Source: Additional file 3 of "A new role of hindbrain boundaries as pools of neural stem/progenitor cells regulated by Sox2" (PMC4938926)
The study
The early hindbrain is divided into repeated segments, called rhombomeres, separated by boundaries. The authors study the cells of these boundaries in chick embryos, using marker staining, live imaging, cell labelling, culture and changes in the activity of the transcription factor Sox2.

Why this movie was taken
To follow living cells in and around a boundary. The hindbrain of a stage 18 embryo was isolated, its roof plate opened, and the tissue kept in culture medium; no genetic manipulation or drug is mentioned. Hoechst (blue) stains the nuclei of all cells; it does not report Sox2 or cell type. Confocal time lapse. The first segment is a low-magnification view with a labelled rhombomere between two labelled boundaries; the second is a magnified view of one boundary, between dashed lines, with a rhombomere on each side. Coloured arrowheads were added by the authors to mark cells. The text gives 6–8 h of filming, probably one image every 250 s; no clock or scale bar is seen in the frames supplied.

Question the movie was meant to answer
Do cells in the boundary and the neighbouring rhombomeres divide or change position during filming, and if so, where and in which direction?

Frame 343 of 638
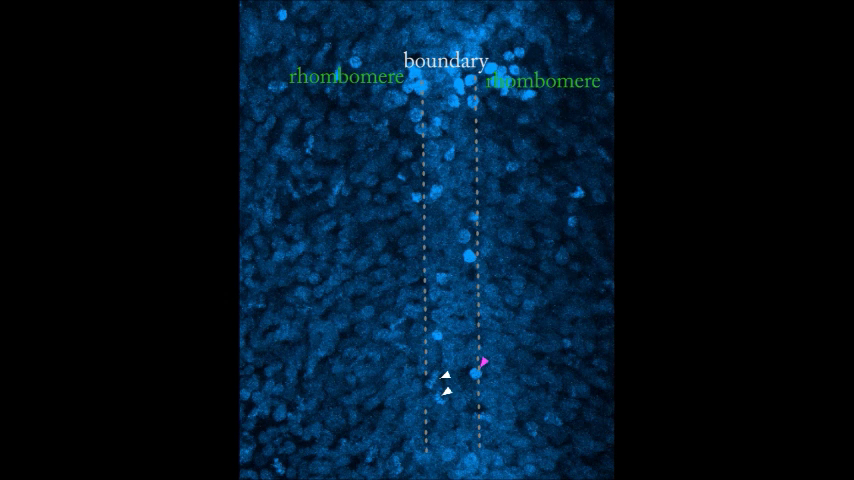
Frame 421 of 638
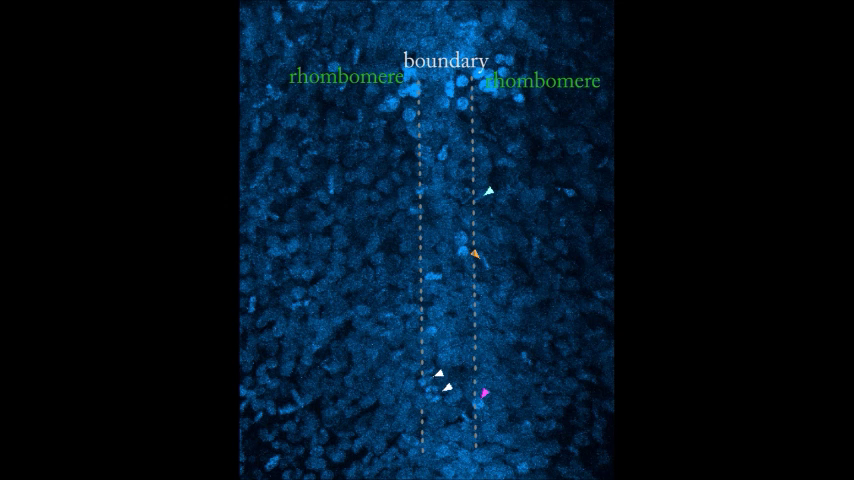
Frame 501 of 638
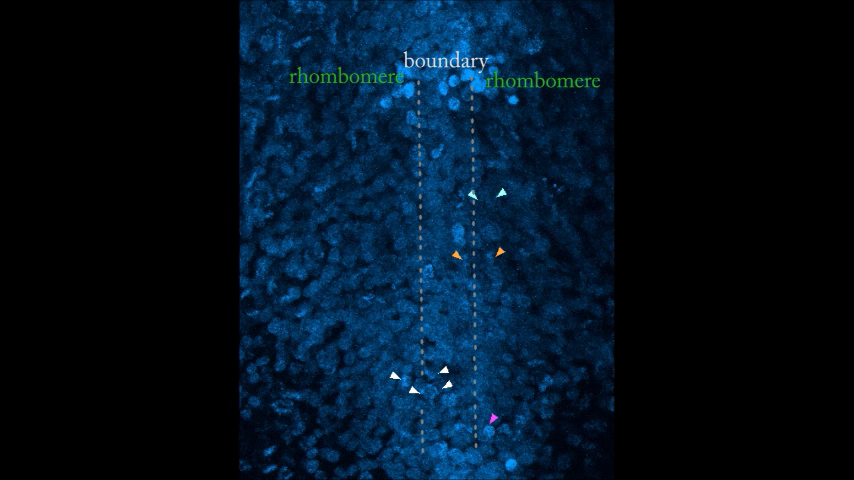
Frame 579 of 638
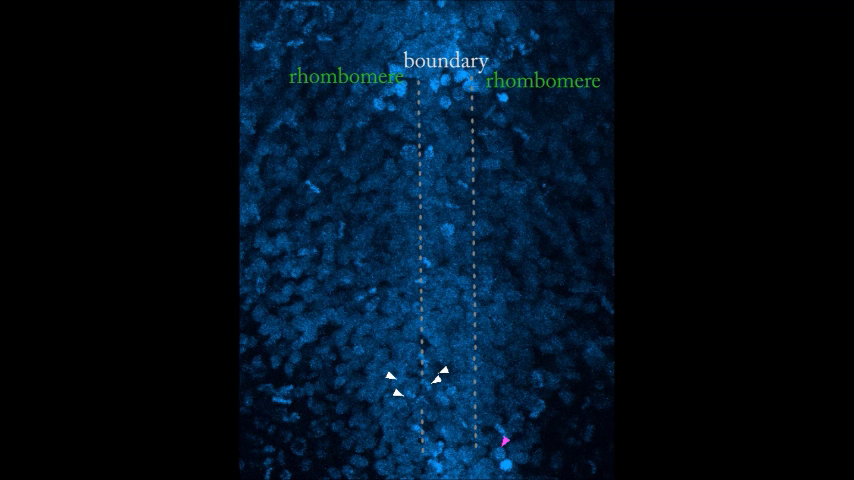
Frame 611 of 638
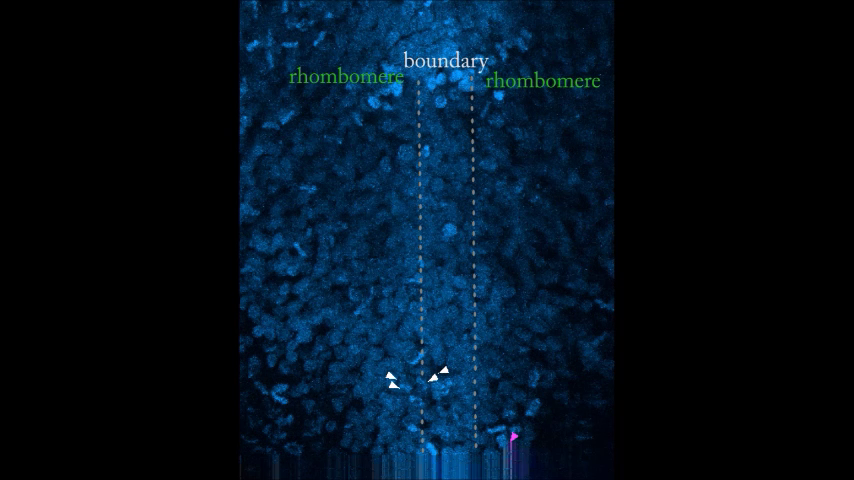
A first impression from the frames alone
Edge cells separate across the boundary, inner cells along it. Seen: two white-marked plates at one edge split across the boundary (by 467 and 527), as does a marked plate beside the opposite edge (by 503). Two cells inside split mainly along its length (541-557). Inference: position may bias the division axis, so edge divisions could place sisters in different environments while inner divisions maintain the boundary population. A line-shaped mechanical or polarity cue could produce this. Five divisions, drifting tissue and hand-drawn lines make the rule tentative.

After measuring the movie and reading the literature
Edge-versus-inside division rule is not shown
In one chick hindbrain movie three measured cells split across the boundary and two along it, but where each cell lies depends on drawn lines that the tissue slides beneath, and five partly hand-picked cells cannot show that edge cells split across while inner cells split along.

What this movie cannot give comes first: testing whether position sets the division axis needs many unselected divisions, a molecular boundary marker and other embryos. The two other movies opened could not supply them.

What is seen: five of five divisions are real. Three separate mostly across the boundary (32°, 5-20° and about 0°), two mostly along it (84° and 64-70°).

The positional half is weak. Of the two 'inner' cells, one lies only 4-5 px inside the left line, beside the lower white cell at 2-4.5 px, although their axes are nearly perpendicular. The other is 15 px inside a 53 px band. The orange cell is about 5 px outside. The lines stay fixed after about frame 393 while, over the segment, the tissue slides left by 13 to 22 px. The verdict depends on how the edge is set: along-dividing cells are deeper than across-dividing ones in 6 of 6 pairs by the lines, 5 of 6 after drift correction, and 2 of 6 by the bright ridge. So two of three measures lean toward the reader, but five cells cannot give a one-sided p below 0.1, and the sample is selected: all three across cells carry arrowheads meant to show contribution to rhombomeres, and neither along cell does.

In the rhombomeres, six of six accepted anaphases lay 45° or more from across, so 'along' is not special to inner boundary cells. Against this, one unresolved pair lay at 28°, curation was not blind, and although synthetic anaphases were found equally at all angles, the detector caught none of the three marked across divisions.

In two of two cells followed, the chromosome plate turned strongly before the sisters parted, so plates should not be used to predict the axis; this is known in other epithelia (abstract).

The sound part, edge divisions toward the rhombomere, is already in the source paper: the movie legend, Fig. 3B and Fig. 7A. I found no angles there. The nearest opened paper shows this kind of rule at Drosophila compartment borders, with hundreds of divisions and tension experiments. Only an untested vertebrate version remains.

Conclusion: real divisions, an unsupported rule, and no evidence on tension, polarity or maintenance of the boundary population.

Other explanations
1. A real edge cue turns spindles across. About 12%. For: 3 of 4 divisions within 6 px of a line are across; 6 of 6 accepted rhombomere anaphases are not; a Drosophila precedent exists. Against: 1 of those 4 (A) divides along; the 3 are author-selected; no myosin, membrane or polarity marker.
2. Depth inside the boundary sets the axis, as the reader proposed. About 5%. For: 6 of 6 pairs by the lines, 5 of 6 after drift correction. Against: 2 of 6 by the bright ridge; B is 5 px from an edge after drift correction while white lower is 11-12 px in; smallest possible one-sided p with five cells is 0.1.
3. The splits are focus or dye artefacts. Under 3%. Paired daughters follow a plate in 5 of 5. Dye or light may slow mitosis (inference).
4. Drift alone makes daughters cross the line. Partial role only: the boundary drifts about 12.5 px between frames 393 and 597, which helps crossing at the left line, but cannot produce the 17-21 px separation of the white sisters.

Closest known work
Nearest opened: PMC6302072 (passages). In Drosophila, parasegment boundary cells (289) divide across the boundary while non-boundary cells (391) divide mainly the other way, and tension is tested by ablation and wounding. Same rule in kind; differs in animal, tissue, numbers and causal tests. It also says spindles settle just before anaphase.
PMC4938926 (opened, source): divisions at the edge toward the rhombomere; no angles or axis comparison with the core.
PMC12951602 (opened, passages): ectoderm cells adjoining the Drosophila mesectoderm divide perpendicular to that boundary, others at random.
PMC4958339 (abstract only): early spindle angles do not reliably predict division axis, as in the plate rotation here.
PMC6739871, PMC10652760, PMC11829766 (search abstracts only): zebrafish hindbrain borders and progenitors; no division-axis rule seen there.
Left as new: only the untested vertebrate version of the axis contrast; no such paper found in eight open-access searches, which does not prove absence.

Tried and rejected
The magnified part has 46 plateau images, the last being the frozen tail; only these were used. The first pair detector gave mostly false pairs. The stricter one recovered synthetic pairs without loss for across (43/64 across, 38/64 diagonal, 37/64 along), but on the real boundary cells it caught anaphase in 1 of 2 unmarked divisions (A, not B) and in 0 of 3 arrowhead-marked across ones; at white lower it listed a pre-anaphase ring. So lack of across divisions in the rhombomere is weak evidence.
A supposed extra division at frames 447-507 was read as long prometaphase of B. The cyan-marked division was too dim to measure. Bright plates at the bottom (521-603) could not be assigned to one cell. My earlier statement that drift correction removes the depth ordering was too strong: 5 of 6 pairs still agree.

